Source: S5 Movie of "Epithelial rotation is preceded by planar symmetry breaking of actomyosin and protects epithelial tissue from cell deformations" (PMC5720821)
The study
The authors use fast confocal live imaging of cultured Drosophila egg chambers to examine non-muscle myosin II at the basal surface of the follicle epithelium, the cell layer around the germline. In normal egg chambers this layer rotates around the anterior-posterior axis. They ask how myosin relates to rotation and to the atypical cadherin Fat2.

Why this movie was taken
It shows a mid-oogenesis (stage 7) fat2 58D/103C mutant egg chamber, a genotype already reported not to rotate, for comparison with rotating controls of the same stage. Green is MRLC::GFP, the myosin II regulatory light chain (Spaghetti squash), expressed in a sqh null background so that it replaces the endogenous protein. Red is a membrane dye (CellMask Deep Red) marking cell outlines. Single panel, basal surface view, anterior to the left. One frame every 6 s; the printed clock runs from 00:00 to 02:54 (min:s). Scale bar 5 µm.

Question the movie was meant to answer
In follicle cells lacking Fat2, how is the myosin signal distributed at the basal surface, how does it behave over time, and what do the cell outlines do?

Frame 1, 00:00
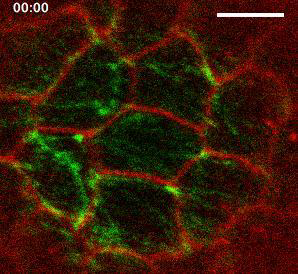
These are follicle cells seen at the surface where they sit on the basement membrane, each outlined by membrane dye, with the germline hidden beneath them. In normal egg chambers, parallel basal actin bundles lie perpendicular to the anterior-posterior axis, and the cells crawl together in that direction across the matrix. From other work, Fat2 acts at cell-cell contacts to coordinate this polarity and the leading-edge protrusions, and without it the layer does not rotate. MRLC::GFP reports where myosin II can pull on actin, so the movie asks how contractile activity is organised when collective migration fails.

At this moment, myosin is distributed very unequally between neighbours and lacks the perpendicular order of a normal layer. One anterior cell carries a thick, clumpy band that curves across its basal surface between opposite corners, clear of the membrane for much of its length. The central cell has only faint, fine fibres. In five of the seven well-outlined cells, fibres or bands lie within about 40° of the anterior-posterior axis, with the same tilt; in the other two they are weak or differ. Local alignment in the wrong direction fits reports that actin in fat2 mutants is locally aligned but not perpendicular to this axis (PMC11829772). Small clusters sit near vertices and along particular edges. The strong band is probably a local contractile network under tension, but one frame cannot tell whether it is transient, whether it deforms its cell, or confirm that the tissue is stationary.

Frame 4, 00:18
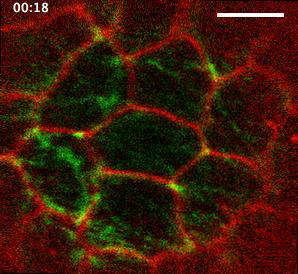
The anterior cell's contractile band is starting to come apart within seconds. At first it was nearly continuous from corner to corner; by 12 s a gap had opened between its end at one vertex and its thick middle, and the limb toward the opposite vertex had dimmed. Both changes persist at 00:18, while myosin remains at both ends and in the middle clump. Filaments are probably disassembling or leaving the weaker stretches faster than they are replaced, though the membranes also look sharper, so a small focal shift may account for some dimming.

The cell's outline barely changes as the band thins, so any tension it carries is not visibly deforming the cell at this stage. Elsewhere, myosin stays at the same vertices and in the same basal clusters, and neighbours remain out of step. The outlines keep their positions, as expected without rotation, but migration at roughly 0.5 µm/min, typical of normal chambers in other work, would hardly show in 18 s.

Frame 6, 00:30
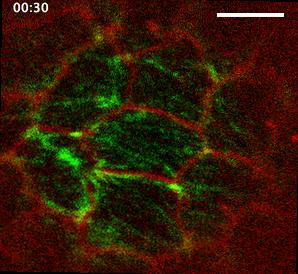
Myosin filaments in these cells sit in patches and fine fibres that come into clearer view here, and in most cells the fibres run obliquely along the anterior-posterior axis, within about 10–30° of it, rather than across it. Neighbours thus share a rough local direction, roughly at right angles to the normal one. Between 00:24 and 00:30 MRLC::GFP rises in several cells at once while the membrane dye dims. So abrupt and widespread a change is probably mostly a focal shift toward the basal cortex rather than synchronised myosin recruitment. The central cell now shows many fine oblique fibres, a bright line along its edge with one lateral neighbour, and a spray of short fibres where that edge meets the anterior cell. Its anterior neighbour on the other side has two arms meeting at a clump, one roughly along the anterior-posterior axis and one across it.

In the cell with the thick band, the middle clump persists and looks more compact. A thin strand reappears toward the posterior vertex, leaving a gap just behind the clump, and signal toward the anterior vertex is visible again. Much of the earlier fading was therefore probably focal, with real loss most likely in the gap. Vertices and outlines hold their positions, with no visible contraction or collective displacement.

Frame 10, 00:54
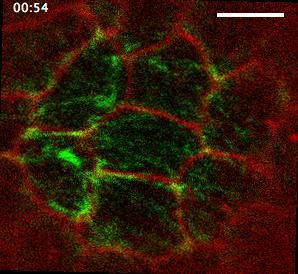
Myosin in the anterior cell shifts from its mid-basal band toward a cell edge. The arm joining the thick clump to the anterior vertex thins from about 00:42 and is nearly gone by 00:54, leaving the clump as an isolated short bar. Over the same seconds, the edge running from that vertex toward the central cell gains MRLC::GFP, which extends from a spot near its far end into an almost continuous line. Opposite changes so close together are hard to explain by focus alone and suggest local turnover: filaments probably disassemble in the arm while others assemble along the edge. No arm is seen sweeping onto the membrane, so direct transfer remains a guess.

The newly enriched edge does not visibly shorten and the clump barely moves, so any added tension is being resisted or is too weak or brief to deform the cell. Elsewhere, the patch at the central cell's posterior vertex fades while neighbours keep their own patterns, so remodelling remains local and uncoordinated. The outlines still show no collective displacement.

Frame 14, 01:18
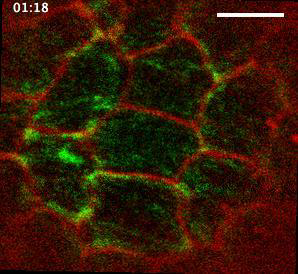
Myosin along the anterior cell's edge is lost from one half and kept in the other. The nearly continuous MRLC::GFP line of 00:54 weakens by 01:00, and by 01:18 it has a gap toward the anterior vertex, while the half nearest the central cell and the vertex itself keep their signal. The earlier shift from band to edge was therefore only partly lasting. The edge has not visibly shortened, so this pulse passed without clear junction contraction. Myosin probably turns over faster in the emptied half, though nothing here measures exchange directly.

The mid-basal bar stays in place throughout, dimming slightly, so stable and short-lived pools coexist within one cell. The neighbour with two arms loses most of the one running across the anterior-posterior axis between 00:54 and 01:06, and a faint trace of it is back by 01:18, while its clump persists. Because bright structures close by remain, focus alone is an unlikely cause of this brief loss. Losses in these two cells overlap in time but not in orientation, and the outlines show no collective displacement.

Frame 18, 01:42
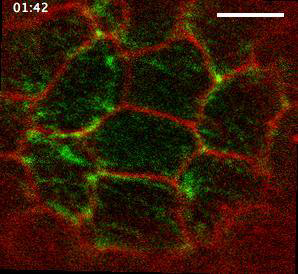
Myosin gathers on the posterior side of the central cell's posterior vertex, showing that clusters can form or relocate as well as decay in this tissue. At 01:18 the cell behind holds only a loose web of MRLC::GFP, with a weak cluster at the vertex. From 01:30 signal builds along this cell's side of the junction, and by 01:42 it is a dense patch, while myosin on the central cell's side of the vertex fades further. Fresh assembly, actomyosin flow or a hand-over across the vertex could produce this; no fibres can be followed.

The anterior cell's edge gains myosin again. By 01:42 it forms a continuous curved line joining the spot near the central cell, still weak toward the anterior vertex, so this edge is reloaded. The mid-basal bar thins and dims. In the two-armed neighbour, the arm across the anterior-posterior axis is restored by 01:30, and by 01:42 its two ends stand out as spots near the membrane while the clump shrinks. Such gains and losses together are hard to explain by focal drift. The patch does not visibly contract its cell, but the anterior cell's basal outline has shrunk by roughly 7% since the start, too gradually to match any one pulse. The outlines show no joint movement across the anterior-posterior axis.

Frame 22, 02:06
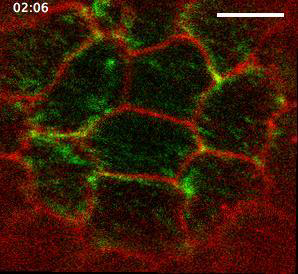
Myosin in the anterior cell briefly refills the arm between its anterior vertex and the mid-basal bar, then loses it again, but the bar itself keeps fading. Around 01:48–02:00 the arm carries diffuse MRLC::GFP that rejoins vertex and bar; by 02:06 it has thinned and the bar has dimmed and split into two weaker clumps. The nearby edge gains over the same period, and by 02:06 signal fills the earlier gap up to the anterior vertex. Arm and edge therefore rise together at first and move oppositely only in the last seconds, so different stretches of one cell's cortex load and unload on partly separate schedules. The anterior cell's basal outline is now roughly 9% smaller than at the start, probably a slow contraction or a change in focus or tilt.

In the cell behind the central one, the new patch persists beside the junction and outlasts the arm; its vertex hardly moves. Farther along the posterior flank, an edge of the central cell's lateral neighbour gathers myosin at its posterior vertex and appears to shorten from about 4.2 to 3.6 µm between 01:42 and 02:06, though its other end is poorly resolved. Myosin fades along the anterior cell's opposite edge. The cell outlines still show no rotation.

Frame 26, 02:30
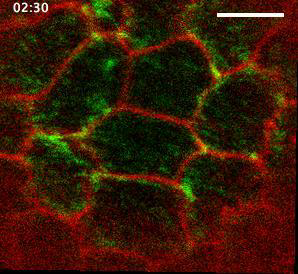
Myosin in the anterior cell gathers closer to the membrane instead of rebuilding the old band in place. From 02:12 MRLC::GFP fills in beside the nearby edge; by 02:18 it reaches back to the fading mid-basal clumps, and by 02:30 it forms a dense wedge along the edge, tapering toward the posterior vertex. The bulk of the cell's myosin on this side has shifted from about 0.8 to 0.6 µm from the edge since 02:06, while its total rises modestly. Cortical flow or contraction toward the edge, with some fresh assembly, would fit this, although assembly near the edge and loss from the middle would look similar. Along the edge itself, signal is strong beside the wedge and near the central cell but dips between them, so edge and band do not simply exchange.

Behind the central cell, the junctional patch narrows into a compact bar as its surrounding haze fades, perhaps as filaments condense. The anterior cell's basal area continues its slow decline, while its posterior neighbour on one side has widened. Many central and posterior outlines have crept about 0.3 µm toward the anterior, with almost no movement in the direction of normal rotation.

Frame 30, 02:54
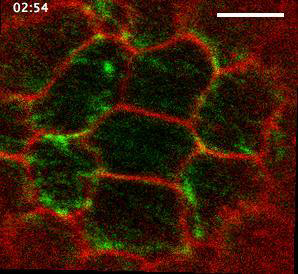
The anterior cell's myosin wedge condenses onto the edge it adjoins. The arm toward the posterior vertex fades from 02:36, and the wedge becomes a compact clump against the membrane. By 02:48 MRLC::GFP again forms a nearly continuous line along that edge. The bulk of the signal has moved from about 0.6 to 0.4 µm from the edge since 02:30, continuing the earlier approach. This favours flow or contraction toward the edge, though disassembly of the inner arm with fresh assembly at the edge remains possible.

Between 02:42 and 02:48 myosin patches brighten along this cell's opposite side, and signal also rises along the far side of the adjacent cell. Membranes there emerge from haze together, so part of this gain is probably focal. Behind the central cell, the compact bar persists and a second spot appears farther along the same junction.

Over the whole movie the anterior cell's basal outline shrinks by about 14%, as the adjacent lateral cell widens by about 12%. Slow contraction could explain this, although tilt or focus may contribute. Much of the field has crept about 0.35 µm toward the anterior, but net movement in the rotation direction is below 0.1 µm, where a rotating stage 7 control moves roughly 1.6–1.9 µm in the same time. Myosin thus remodels locally without rotation.

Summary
Follicle cells contract their basal cortex by assembling myosin II on actin, and in normal chambers they crawl together over the matrix. In this fat2 mutant field, myosin keeps assembling and turning over, but each cell does so in its own place and at its own time. The anterior cell begins with a mid-basal band (00:00). Its anterior arm is nearly gone by 00:54, as MRLC::GFP fills the adjoining edge. Half of that edge empties (01:18), then reloads (01:42). The arm refills briefly (01:48–02:00) while the mid-basal bar fades, and the remaining myosin draws toward the edge, ending as a clump against it (02:54). At the central cell's posterior vertex, a cluster fades on one side as a junctional patch builds on the other (01:30–01:42), later a compact bar. Some brightness jumps, notably at 00:30, are probably focal, and signal seems equalised between frames, so only redistribution can be read. The field creeps about 0.35 µm toward the anterior, but less than 0.1 µm in the rotation direction; a rotating stage 7 control moves 1.6–1.9 µm in the same time. Realignment margins of about 0.3 µm or less could not hide that.

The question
Largely. Without Fat2, myosin lies unequally between cells, in basal clumps, fine fibres, vertices and some edges. It is not unordered: in most cells fibres lie within about 40° of the anterior-posterior axis (00:00, 00:30), whereas in the control they run nearly perpendicular to it. This fits reports of local but misdirected actin alignment in fat2 mutants (PMC11829772). Myosin remodels over roughly 10–60 s, with transient arms and edge lines beside longer-lived patches (00:54, 01:18, 02:06, 02:30, 02:54). Cell outlines keep their neighbours and do not rotate; individual cells change shape slowly. This is one small field over three minutes, so the shared fibre direction may be local, and the movie cannot show which features result from losing Fat2 itself or from failed rotation.

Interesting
1. Myosin in the anterior cell moves toward its edge from about 02:00, the bulk shifting by roughly half a micrometre. In normal stage 9–10 cells, basal ROCK and myosin waves start at the membrane and travel inward (PMC5865161), so this may be a different process, such as contraction toward an anchor. Band and edge load oppositely at times (00:54) but also rise together (01:48–02:00), so a shared pool is not established. Confidence is moderate for the movement and low for the cause. Faster volumetric imaging with a Rho activity sensor and photoconverted myosin could separate flow from turnover.

2. The anterior cell's basal area falls steadily by about 14% while the adjacent lateral cell gains about 12%. One myosin-lined edge, on the flank of the cell beside the central one, also looks a fifth to a quarter shorter, mostly after 01:18. Slow contraction may therefore proceed beneath the fast pulses. Confidence is moderate for the area change and low for the edge, because one end is blurred and focus and tilt vary. Segmentation in z-stacks and laser cutting of edges would test it.

3. The patch behind the central cell outlasts the anterior cell's arms, and a second spot appears along its junction (02:30–02:54). It may be anchored at an adhesion or protrusion site. Confidence is high for persistence, low for anchoring. Co-imaging actin and adhesion markers, FRAP and mosaic labelling would test this and identify the owning cell.

